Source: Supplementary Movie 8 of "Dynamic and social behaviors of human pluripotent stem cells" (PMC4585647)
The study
The authors dissociate human pluripotent stem cell colonies into single cells, replate them, film them for days without invasive sampling, and ask whether movement, division, cell area and relations to neighbours can be used to predict cell survival and fate.

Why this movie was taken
It belongs to the part of the study that compares cell behaviour in different media. Here human embryonic stem cells (hESCs) are in medium meant to support pluripotency, with no differentiation factor added; a companion movie shows hESCs in 20% fetal bovine serum. The images are greyscale transmitted light (phase-contrast in appearance), a single field with no fluorescent marker. Cells were kept at 37 °C and 5% CO2 in a Nikon Biostation, with medium changed every 24 h. The printed clock runs from 0 to 5880 min (about 98 h); the methods state one image every 10 min, but the distinct images in this file appear to be about 20 min apart. Seeding density, which hESC line was used and scale are not stated for this movie.

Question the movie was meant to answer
How do the shape, spread area, movement, division and cell-cell contacts of hESCs and their progeny change over about four days in this medium?

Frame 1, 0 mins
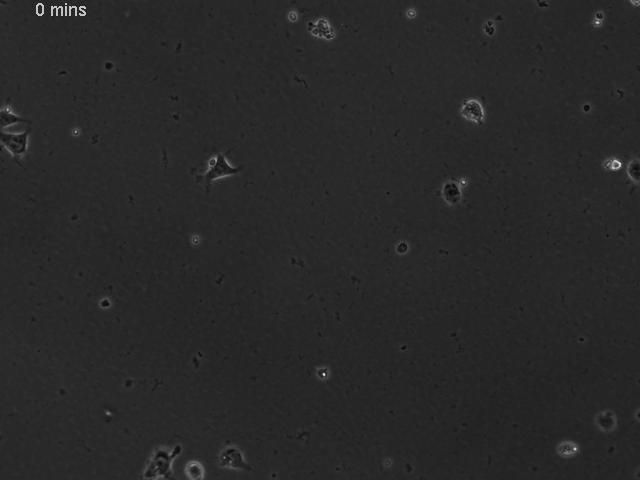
Human embryonic stem cells normally live as tightly packed epithelial colonies, held together by E-cadherin junctions and anchored to matrix through integrins. Separating them removes the junctions. In other studies this drives Rho/ROCK-dependent actomyosin overcontraction, with blebbing and often apoptosis, so a lone cell must re-attach, spread and either find neighbours or divide to rebuild a colony. This movie asks how survivors do that over four days in medium meant to support pluripotency, using only shape, spread area, movement, division and contact as readouts; with no marker, pluripotency itself cannot be seen.

At clock 0 the population is sparse and few cells have established themselves. One isolated cell has flattened into an angular shape with pointed corners, so it has already gripped the substrate and is pulling against its adhesions; a small rounded body sits against it. A pair of spread cells lies close together at the field's edge, and a few more are partly spread elsewhere. Most other bodies are rounded or lumpy and granular, and several are much smaller than a spread cell. These are probably dying cells and apoptotic fragments from dissociation, though some of the larger round ones could be viable cells yet to spread, or cells rounded for mitosis. One frame cannot separate these.

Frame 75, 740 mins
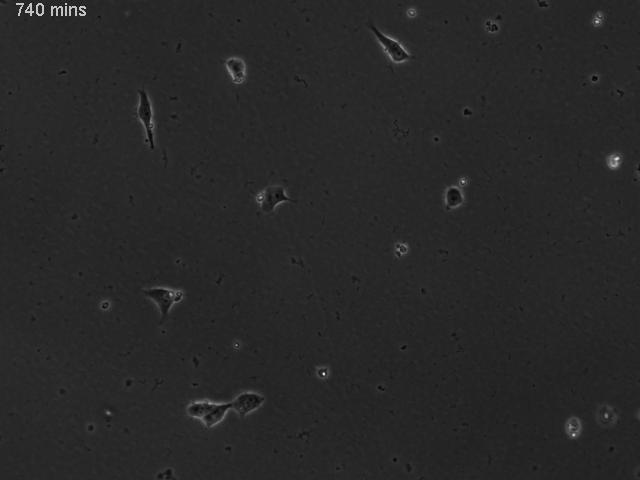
The hESCs that had attached are already dividing as well as crawling, but contact does not yet reliably hold them together. The isolated angular cell rounds up by 30 min, is a doublet at 70, and by 90–120 is two spread sisters joined by a thin strand, which then part and wander separately. One cell of the edge pair rounds by 10 min and is two spread cells by 70; probably it is these sisters that stretch a thin link until it breaks near 310 min, and one then leaves the field. Crawlers keep switching between elongated and multi-pointed shapes, probably through cycles of Rac-driven protrusion and actomyosin-driven retraction.

The lower cells did the opposite. One rounds at 230 min and is a doublet at 270; a daughter and two neighbours converge by about 550–590 min into a group of three that remains in contact, perhaps through renewed E-cadherin junctions.

I was too pessimistic about the granular bodies: two large, lumpy ones spread and migrated, so that look was reversible. The smaller rounded bodies mostly stayed put without spreading, consistent with dead cells or debris. One compact cell spread briefly but barely travelled, so motility varies among survivors.

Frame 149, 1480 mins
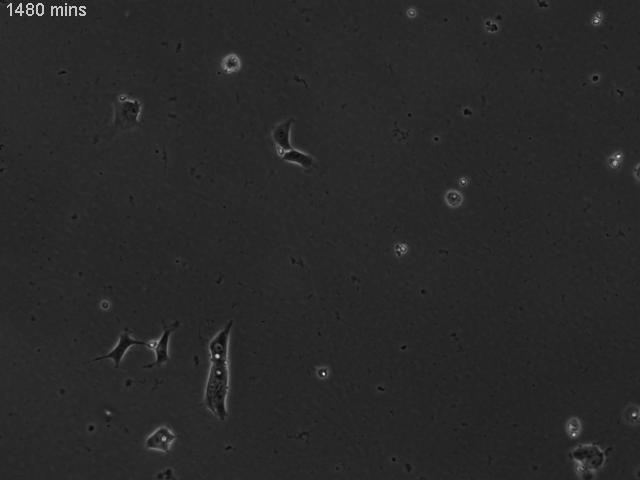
The hESC population is now splitting between cells that divide and cells that fail to stay spread. Two solitary crawlers round up almost together, at 1390 and 1410 min, are doublets at 1420 and 1440, and have re-spread as joined pairs within about 10–20 min. Followed back, they are the sisters born at 70 min, so they kept nearly equal cycles of 22–23 h despite wandering apart. Inherited cell-cycle state would explain this; in other cultures hESC sisters tend to share G1 length, though not always [PMC6782112]. The thin link in the left-hand pair could be a late cytokinetic bridge. The bright granule on it was carried by the parent, so it isn't good evidence of a midbody.

The lower trio stretched into a chain by 860 min, then drew together by 1110 min and moved as one elongated group. This strengthens the case for load-bearing, probably E-cadherin-based, adhesion that still lets cells rearrange.

Two compact cells rounded up and stayed so for hours, too long for ordinary mitosis, so they are probably detaching or dying; counting a barely motile one as a survivor was premature. Other cells entered the field, so local numbers don't measure proliferation alone.

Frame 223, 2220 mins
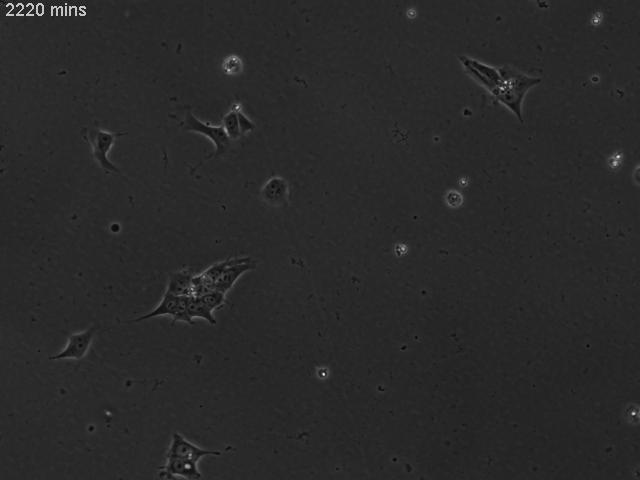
The hESCs are clearly proliferating, but sisters don't always stay together. The upper-left cell, spread at 1600 min, is a bright, smooth round body at 1740, a doublet by 1760 and two spread cells by 1780, the sequence of mitotic rounding, division and re-spreading. These daughters separate. A lower cell stays round from about 1560 to 1690 min, a slow mitosis, becomes a doublet at 1700, and its daughters remain in contact. Both sister pairs from 1420–1440 min have parted too, probably because crawling forces outcompete young junctions.

One of those sisters joins the neighbouring trio by 1600 min and stays, so the growing colony is not purely clonal. It becomes a compact island of perhaps seven or eight cells; one of them rounds at 2170 min and two cells lie in its place by 2190, so division probably adds to recruitment. Its cells rearrange and extend pointed edges without dispersing, suggesting junctions that share tension across the group.

A second group forms from cells entering at the upper right: one rounds against its partner at 1760 min and is two attached daughters by 1790–1810. One upper-left daughter now touches one of the 1420 min sisters, a possible merger between lineages. The two long-rounded bodies remain unspread, strengthening the case that they are dying or dead.

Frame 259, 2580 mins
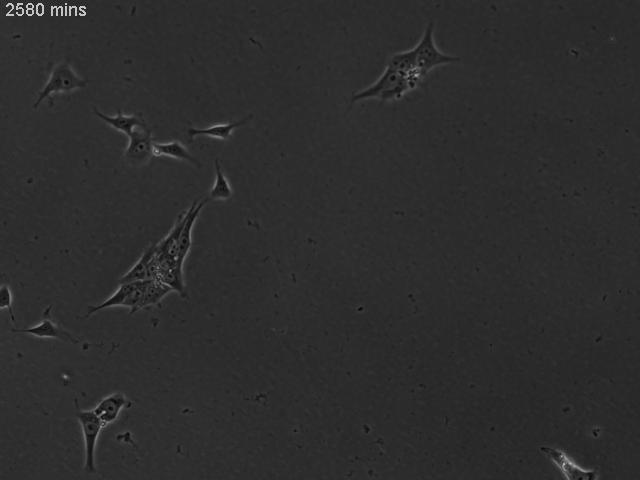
The hESCs keep dividing, and daughters re-spread within about 20 min but stay tethered by a thin strand for an hour or two. The compact cell above the main island is a smooth, bright round body at 2400 min, a doublet at 2420 and two spread cells by 2430–2440; their strand is still there at 2550. A second cell, touching a neighbour to its left, rounds at 2420 and is a doublet at 2440, and its daughters stay attached to that neighbour as a trio. These two dividing cells are the sisters born at 1420 min, so their cycles again match, at about 17 h. The solitary cell left of the island is a rounded doublet at 2520 and two linked, crawling cells by 2540. This fits mitotic loss of adhesion followed by fast re-attachment. One new daughter touches the island's tip by a thin process from 2450 min but is barely attached by 2580, so contact doesn't guarantee recruitment.

The island narrows to a waist between two lobes at 2300–2400 min, re-compacts, then elongates without breaking, more evidence for tension-bearing junctions.

The long-rounded bodies all vanish between 2560 and 2570 min while spread cells remain, probably washed off at a medium change. Weak adhesion fits death but doesn't prove it. The whole field also shifted then, so that common displacement isn't migration.

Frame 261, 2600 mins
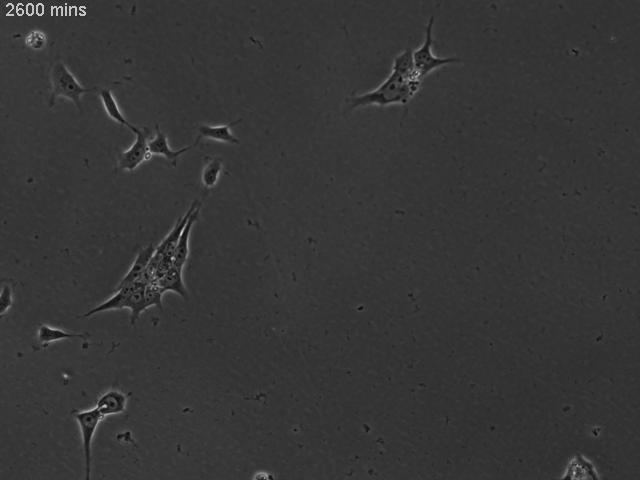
The hESCs are remodelling their contacts within 10–20 minutes, faster than weak links mature into stable junctions. The presumed new sisters left of the island are joined by a fine strand at 2590 min, but by 2600 it is gone and the inner sister tapers the opposite way. Probably a retraction fibre or tenuous adhesion broke as its polarity reversed. The cell above the island shortens into an oval and stays separate from the tip.

In the upper trio, one cell stretches away but keeps a thin tether, while its partners draw closer. Thin processes also nearly bridge to the solitary cells on either side; actual contact is unclear. The main island only reshapes its scalloped margin and holds together, as expected if contractile tension is shared across several junctions.

A granular round body appears at upper left by 2600 with no spread precursor at 2590, so it probably drifted in, dead or detached, rather than rounding for mitosis.

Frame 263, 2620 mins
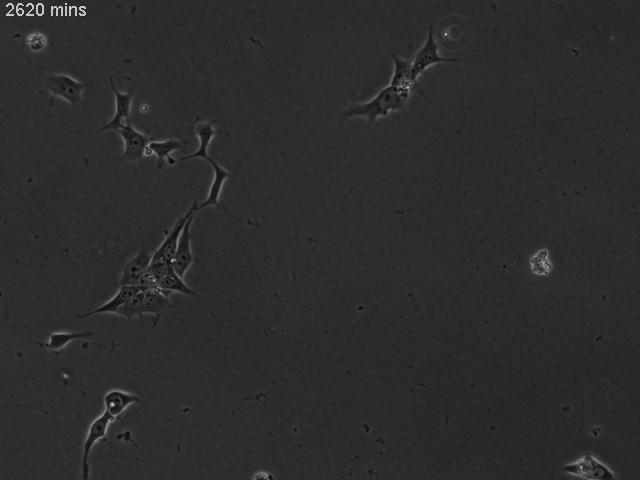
The hESCs are turning near-misses into contacts: the solitary cell above the island stretches from an oval into a spindle, meets the neighbour above it by 2610 min, and by 2620 its lower end reaches the island's tip. The neighbour's process also comes close to the upper trio, nearly linking the two groups in a chain. The two chain cells are the sisters born at 2420 min, whose strand was still visible at 2550, so this is sisters touching again after a short separation. Whether these touches mature into junctions cannot be seen yet.

In the trio, the tethered cell shortens and broadens beside its partner, so that link bore load rather than snapping, while the nearby upper-left cell withdraws its process. The island holds together.

A granular body arrives blurred at right at 2610 and is sharp, lumpy and displaced by 2620, so it probably settled from suspension, perhaps a detached or dying cell. The granular cell at lower right instead elongates, again showing that granularity alone doesn't mean death.

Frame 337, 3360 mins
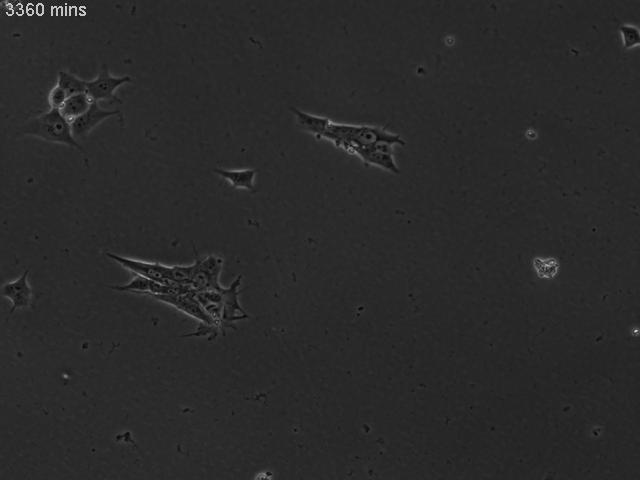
The hESCs are now forming multicellular groups as well as crawling, but only some contacts last. The chain made at 2620 min did not mature: the bridging cell lets go of the island by about 2720 and of its sister by 2730–2740, nearly reaches the island again at 2820, then stays alone through 3360. The trio's middle cell rounds at 2650 min and is a doublet at 2670, giving six upper cells. These sort into two trios by 2870–2990, meet by 3030, and compact into a rosette. Division and merger both contribute, and the members trace to more than one founder, so this group is not purely clonal. The haloed, rounded cell inside it could be compressed by neighbours or nearing mitosis.

The lower-left solitary cell touches the island by 2850 and is probably drawn in as its tail. In the island a cell rounds at 2680 min, is a doublet at 2710 and re-spreads in place, so it grows by division too. It gathers into a crowded mass by 3240, then fans into aligned spindles by 3360, so its junctions hold while cells remain motile.

In the upper-right group, one cell is bright and round on a tether at 2870, is drawn in as a doublet by 2900, and its daughters spread within the group, a division without detachment. The granular body at right stays unspread, supporting death.

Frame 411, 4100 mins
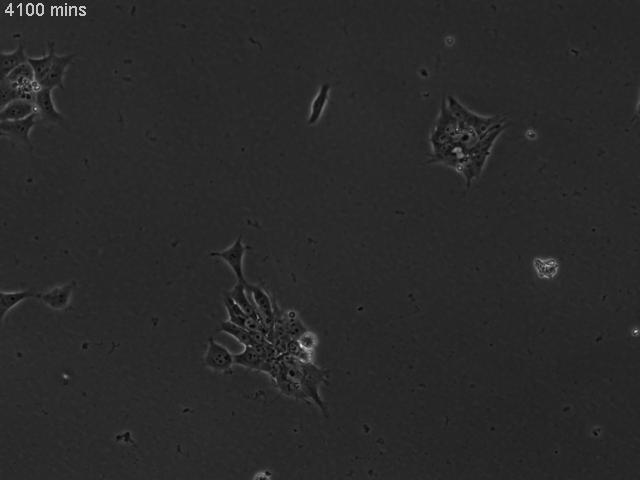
The hESC groups now crawl and reshape as units, while single cells divide and choose between wandering and joining. The bridging cell left alone at 3360 min rounds at 3440, is a doublet at 3470 and two cells on a thin strand by 3480. The sisters then diverge: one stays solitary, while the other touches the island by a fine process from about 3780, lets go and re-touches, and by 4100 is stretched on a stalk. This contact has outlasted the failed 2620 touch, so a junction may be maturing. A cell at the left edge of the field also divides, round at 3540–3560 and a doublet at 3570, and its daughters keep finding each other on a thin link.

The island fans, narrows and travels without fragmenting. A granular, blebbing patch breaks out in it at 3760 min and condenses by 3840–3870 into two bright round bodies that are still there at 4100. That order and five-hour span argue against mitosis; extrusion or death is plausible.

The upper-left rosette gains cells by division: several of its cells round between 3470 and 3510, one making a clear doublet at 3520, before part of it leaves view. The upper-right group opens from spindle to star, then re-compacts.

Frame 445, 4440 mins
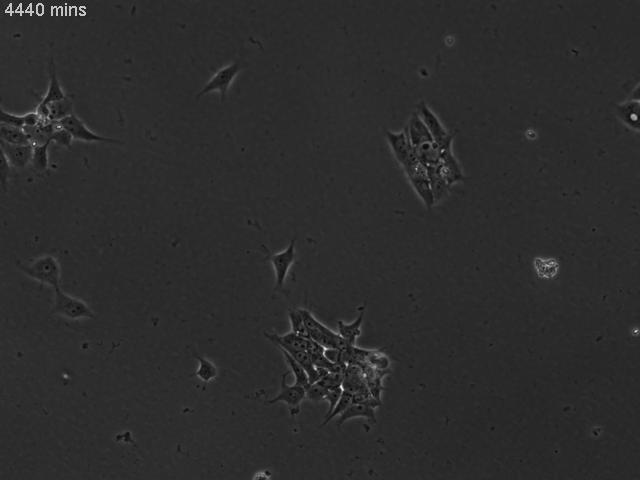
The main hESC island keeps cohesion in its core while exchanging cells at its edge. The stalked contact fails: that cell still holds a thin link at 4240 min, is a free spindle by 4270, and afterwards only brushes the island near 4400, so hours of touch didn't secure a lasting junction. On the island's left edge, the loosely attached cell is a bright, smooth round body at 4230 and a doublet against the island at 4260; by 4290 one daughter lies within the margin while the other stretches outward, and it crawls free by 4320. Sisters of one mitosis thus take opposite fates, one retained and one escaping.

On the opposite side, a cell throws out a long process by 4270, then shortens it by 4380 without leaving, as if its rear adhesions outpulled its front. Haloed bodies persist there, so crowding or extrusion remains likelier than mitosis.

The upper-right group pulls from star into aligned cells while moving toward the island. The left pair stays linked as it travels, so two-cell contacts can last.

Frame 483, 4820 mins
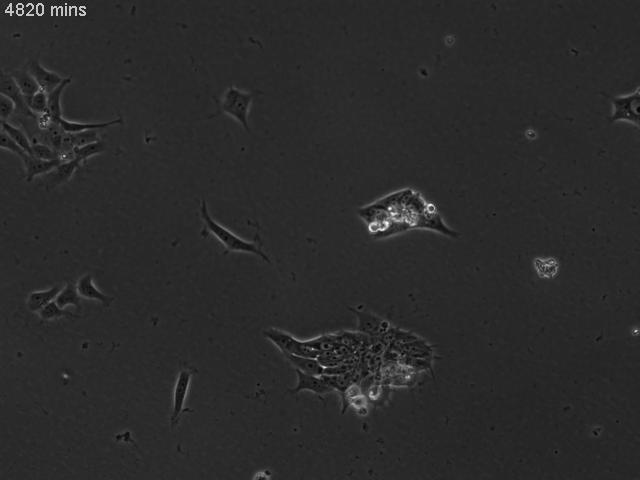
The hESCs are now building a small colony by division without scattering, while a larger group abruptly changes tension. In the left pair, probably sisters born near 3570 min, one cell is round at 4620 and a doublet at 4630–4640 above its spread neighbour, giving three cells by 4650. The neighbour rounds at 4710–4730, is a doublet at 4740, and four cells are in contact by 4750–4820. The partners thus divided about 100 min apart after roughly 18–19 h, and here contact survived mitosis, unlike in many earlier sisters.

The upper-right group stays flat through 4760 min around a cell with a persistent ring-like interior, perhaps a vacuole or engulfed cell. The ring gives way to two haloed ovals at 4790–4800, and by 4820 the group has lost about a quarter of its spread area and thickened, with bright round bodies. Collective actomyosin contraction is plausible; some bodies could be mitotic or dying. The main island shows no matching collapse, arguing against a field-wide cause.

That island lengthens while an upper cell nearly peels away at 4630, then is held again. Its bright bodies recur from 4560 and lie mostly at its lower margin by 4820, favouring crowding or extrusion over mitosis alone. The solitary crawlers remain alone.

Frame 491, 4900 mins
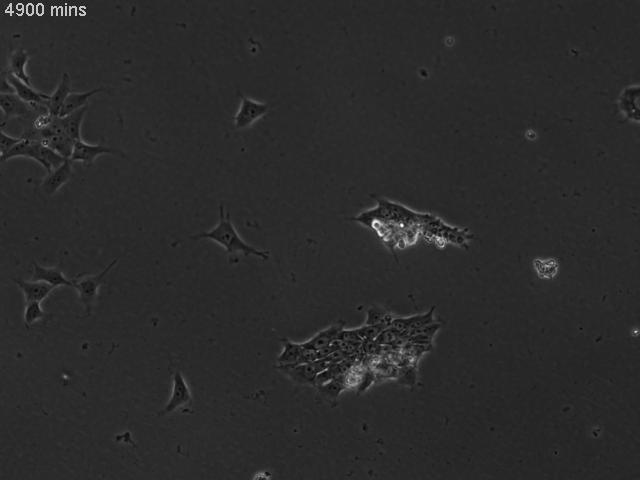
The contracted upper-right hESC group isn't relaxing, and one of its arms is now probably in trouble. Its bright round bodies keep shifting along the lower margin, while the tapered cell at its right end is still fairly smooth at 4870 min but granular by 4890 and a beaded, lumpy strip by 4900. Blebbing or vacuolation, perhaps early death, fits this better than mitosis, so contraction alone no longer explains the change. With no death marker, recovery remains possible.

The main island behaves differently. Its long left point retracts by 4890, and the bright bodies bulging from its lower edge are drawn back against it as broader granular patches. None is seen leaving, so I should not treat extrusion as established; piled or rounded cells remain plausible.

The new four-cell colony stretches from a cluster into an arch but stays linked, so its young contacts withstand crawling forces. The solitary cells only switch polarity, with no visible division.

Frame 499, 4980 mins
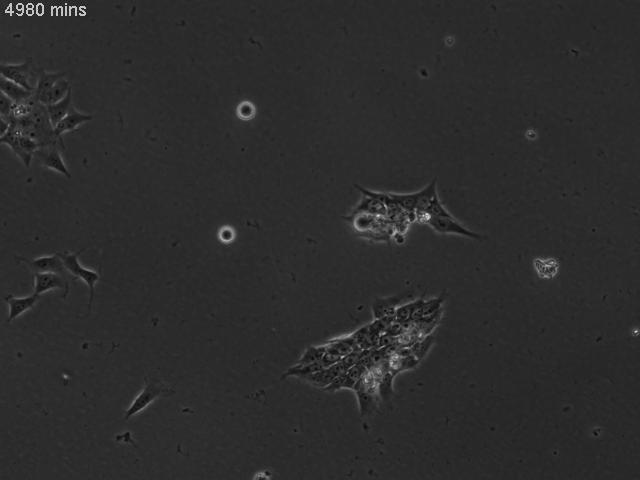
Two solitary hESCs have rounded up almost together, probably entering mitosis. The cell between the groups is still spread at 4940 min, drawn in and rough at 4950, and smooth and round by 4970. The upper cell shortens, re-extends at 4950, then rounds by 4970. Loss of focal adhesions and cortical stiffening would explain such fast rounding. Both can be followed back to the doublet at 3470 min, so they are most likely sisters with a matched cycle of about 25 h; only the hours one spent touching the island leave some doubt. Detachment or death isn't excluded until daughters appear.

I was too pessimistic about the upper-right group: its beaded arm is smooth again by 4930 and two spread points by 4980, so the blebbing or vacuolation was reversible. The group flattens as its bright bodies subside, but a large ring-like compartment and small granules remain.

In the four-cell colony, one member appears to separate at 4930 and reconnects by 4950, so its contacts are less secure than I implied. The main island sends out lower projections without fragmenting.

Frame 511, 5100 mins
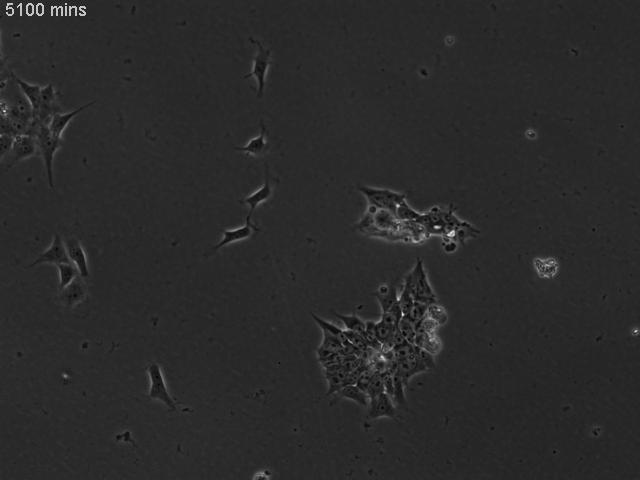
Both rounded solitary hESCs were in mitosis. The upper one is a doublet and the lower an elongated oval at 5000 min, and by 5020 each is two spread daughters on a thin strand, so re-adhesion takes about 20 minutes. The two divisions fall within about 10 min of each other, which strengthens the case that these presumed sisters inherited matched cycle timing. The upper daughters part by 5070, while the lower pair stays close and still shares a fine link at 5100; similar births again lead to different contact.

In the upper-right group, the right arm recovers only briefly: it turns beaded again by 5060 and is partly re-extended but lumpy at 5100. Repeated blebbing or vacuolation suggests continuing stress, so I was too reassuring. A small dark body leaves the group's lower edge and later lies beside that arm, perhaps a shed fragment.

The main island holds its point until 5060, then draws it in and becomes broader, with protrusions around its margin. Bright bodies subside below but bulge at its right edge, so crowding seems to shift rather than resolve.

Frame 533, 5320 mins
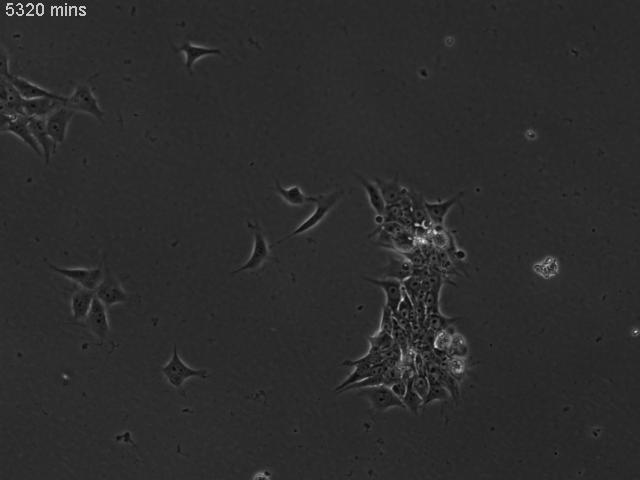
Two multicellular hESC groups have merged, and the join is holding. The main island's upper point and the upper group's lower edge reach toward each other by 5170 min. A narrow bridge of cells joins them by 5210, and by 5280–5320 it is a broad waist of cells aligned along the new axis. Filling in so quickly suggests that cells crawled into the gap while new junctions, probably E-cadherin-based, began sharing tension across it. The merged colony cannot be assumed clonal.

The beaded arm has spread again by 5140, so its stress was reversible once more. Haloed bodies stay on the island's right edge for over three hours, too long for one mitosis; piled-up or dying cells remain plausible.

One upper daughter meets the two lower daughters by 5140–5210, and they repeatedly link, part and relink, possibly as cousins, while its sister wanders off alone. The four-cell colony rearranges without losing a member.

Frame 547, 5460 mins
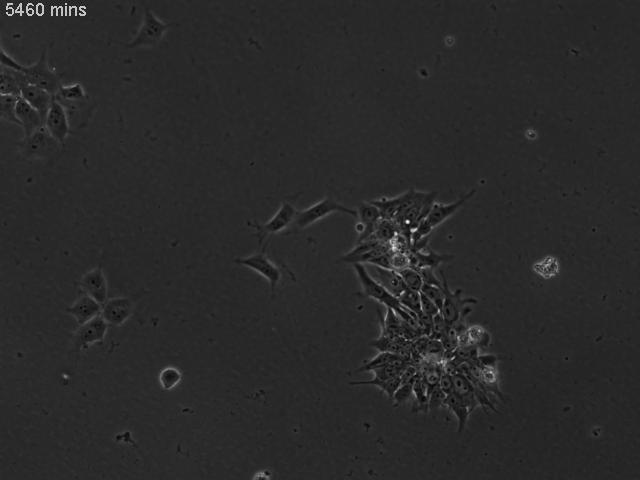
The merged hESC colony is sharing and redistributing load without breaking apart. A bundle of several cells at its lower left draws out into a spindle and by 5390–5410 min is almost cut off, held at a narrow, bright neck. By 5440 it is pulled back, and by 5460 the lower colony fans out on all sides. Junctions in that neck, probably E-cadherin-based, seem to have outlasted the cells' outward traction. Clefts open along the left of the waist, yet elongated cells keep the two halves joined, so the merger has held for over four hours.

The trio of presumed cousins links into a chain that touches the colony's upper edge by 5440. One process still reaches it at 5460, while the lowest cell has largely parted, so recruitment is unproven.

The lower-left solitary cell contracts to an oval by 5410, looks rough-edged at 5440, and is smooth and round at 5460. Mitosis is likely, but no daughters are visible. The four-cell colony stays together.

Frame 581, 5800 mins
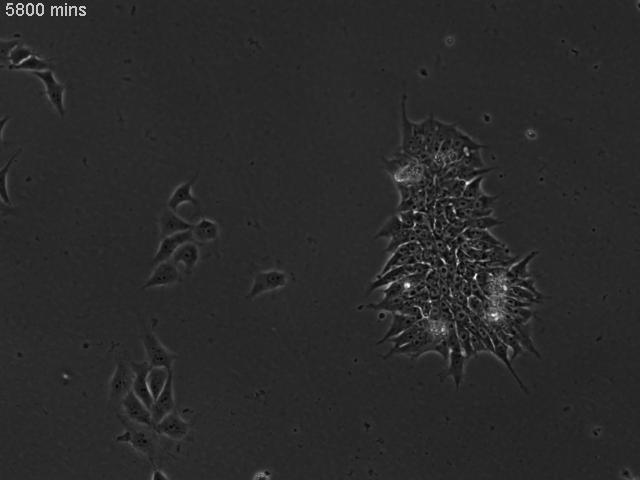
The merged hESC colony is turning from two joined lobes into one continuous sheet. The clefts and waist fill in by 5630–5690 min, and by 5800 the centre is crowded with small, bright-bordered cells, while marginal cells taper outward. Crowding and junctional tension probably confine the core while edge cells pull on the matrix. Bright, granular patches persist, still compatible with piled-up or dying cells.

The lower-left rounded cell was in mitosis: it is a doublet at 5500, and its two spread daughters share a link at 5520 and part by 5550. The presumed-cousin trio loses its touch on the colony by 5620 but stays together, so that recruitment failed. In the four-cell colony, one member rounds at 5670–5690, is a doublet at 5700 and leaves five cells in contact by 5730, so this small group again grows without scattering.

A marginal cell reaches the granular body at right by 5740–5760; by 5770 that body is gone from its place and a similar one lies on the colony's edge, so the colony probably picked it up. From 5760 onward every step rearranges nearly every group, although fixed debris stays put. Each such change is at least as large as two to four hours produced earlier, so these images are probably hours apart, and the larger left-hand groups can only tentatively be traced to the trio and the five-cell colony.

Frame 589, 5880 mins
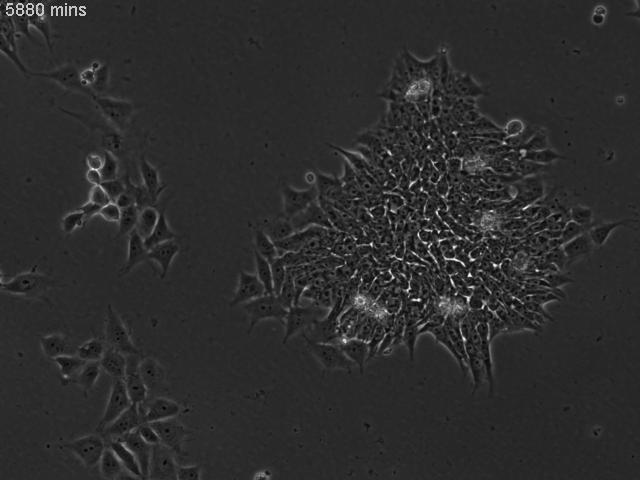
The hESC colony has grown into a broad epithelial-like sheet, through proliferation with some recruitment. Its area increases about 2.3-fold, including a small left-hand group that closes in by 5840 min, touches the margin by 5850 and is joined by 5860–5870, leaving larger, flatter cells along that edge. The core stays packed with small cells outlined by bright borders, while marginal cells keep spreading outward. This suggests that junctions and crowding confine the interior while edge traction widens the sheet. The granular patches persist without visible loss of cohesion, and their cause remains unclear.

Division probably continues outside too: the lower-left group is fuller, and a bright round doublet beside it at 5830 is gone by 5840. Several round cells in the upper-left group could be mitotic or loosening.

Large jumps recur at every step, and such growth cannot fit in 80 minutes, so these late images are probably hours apart. Printed times here shouldn't be used as rates, and compactness alone doesn't prove pluripotency.

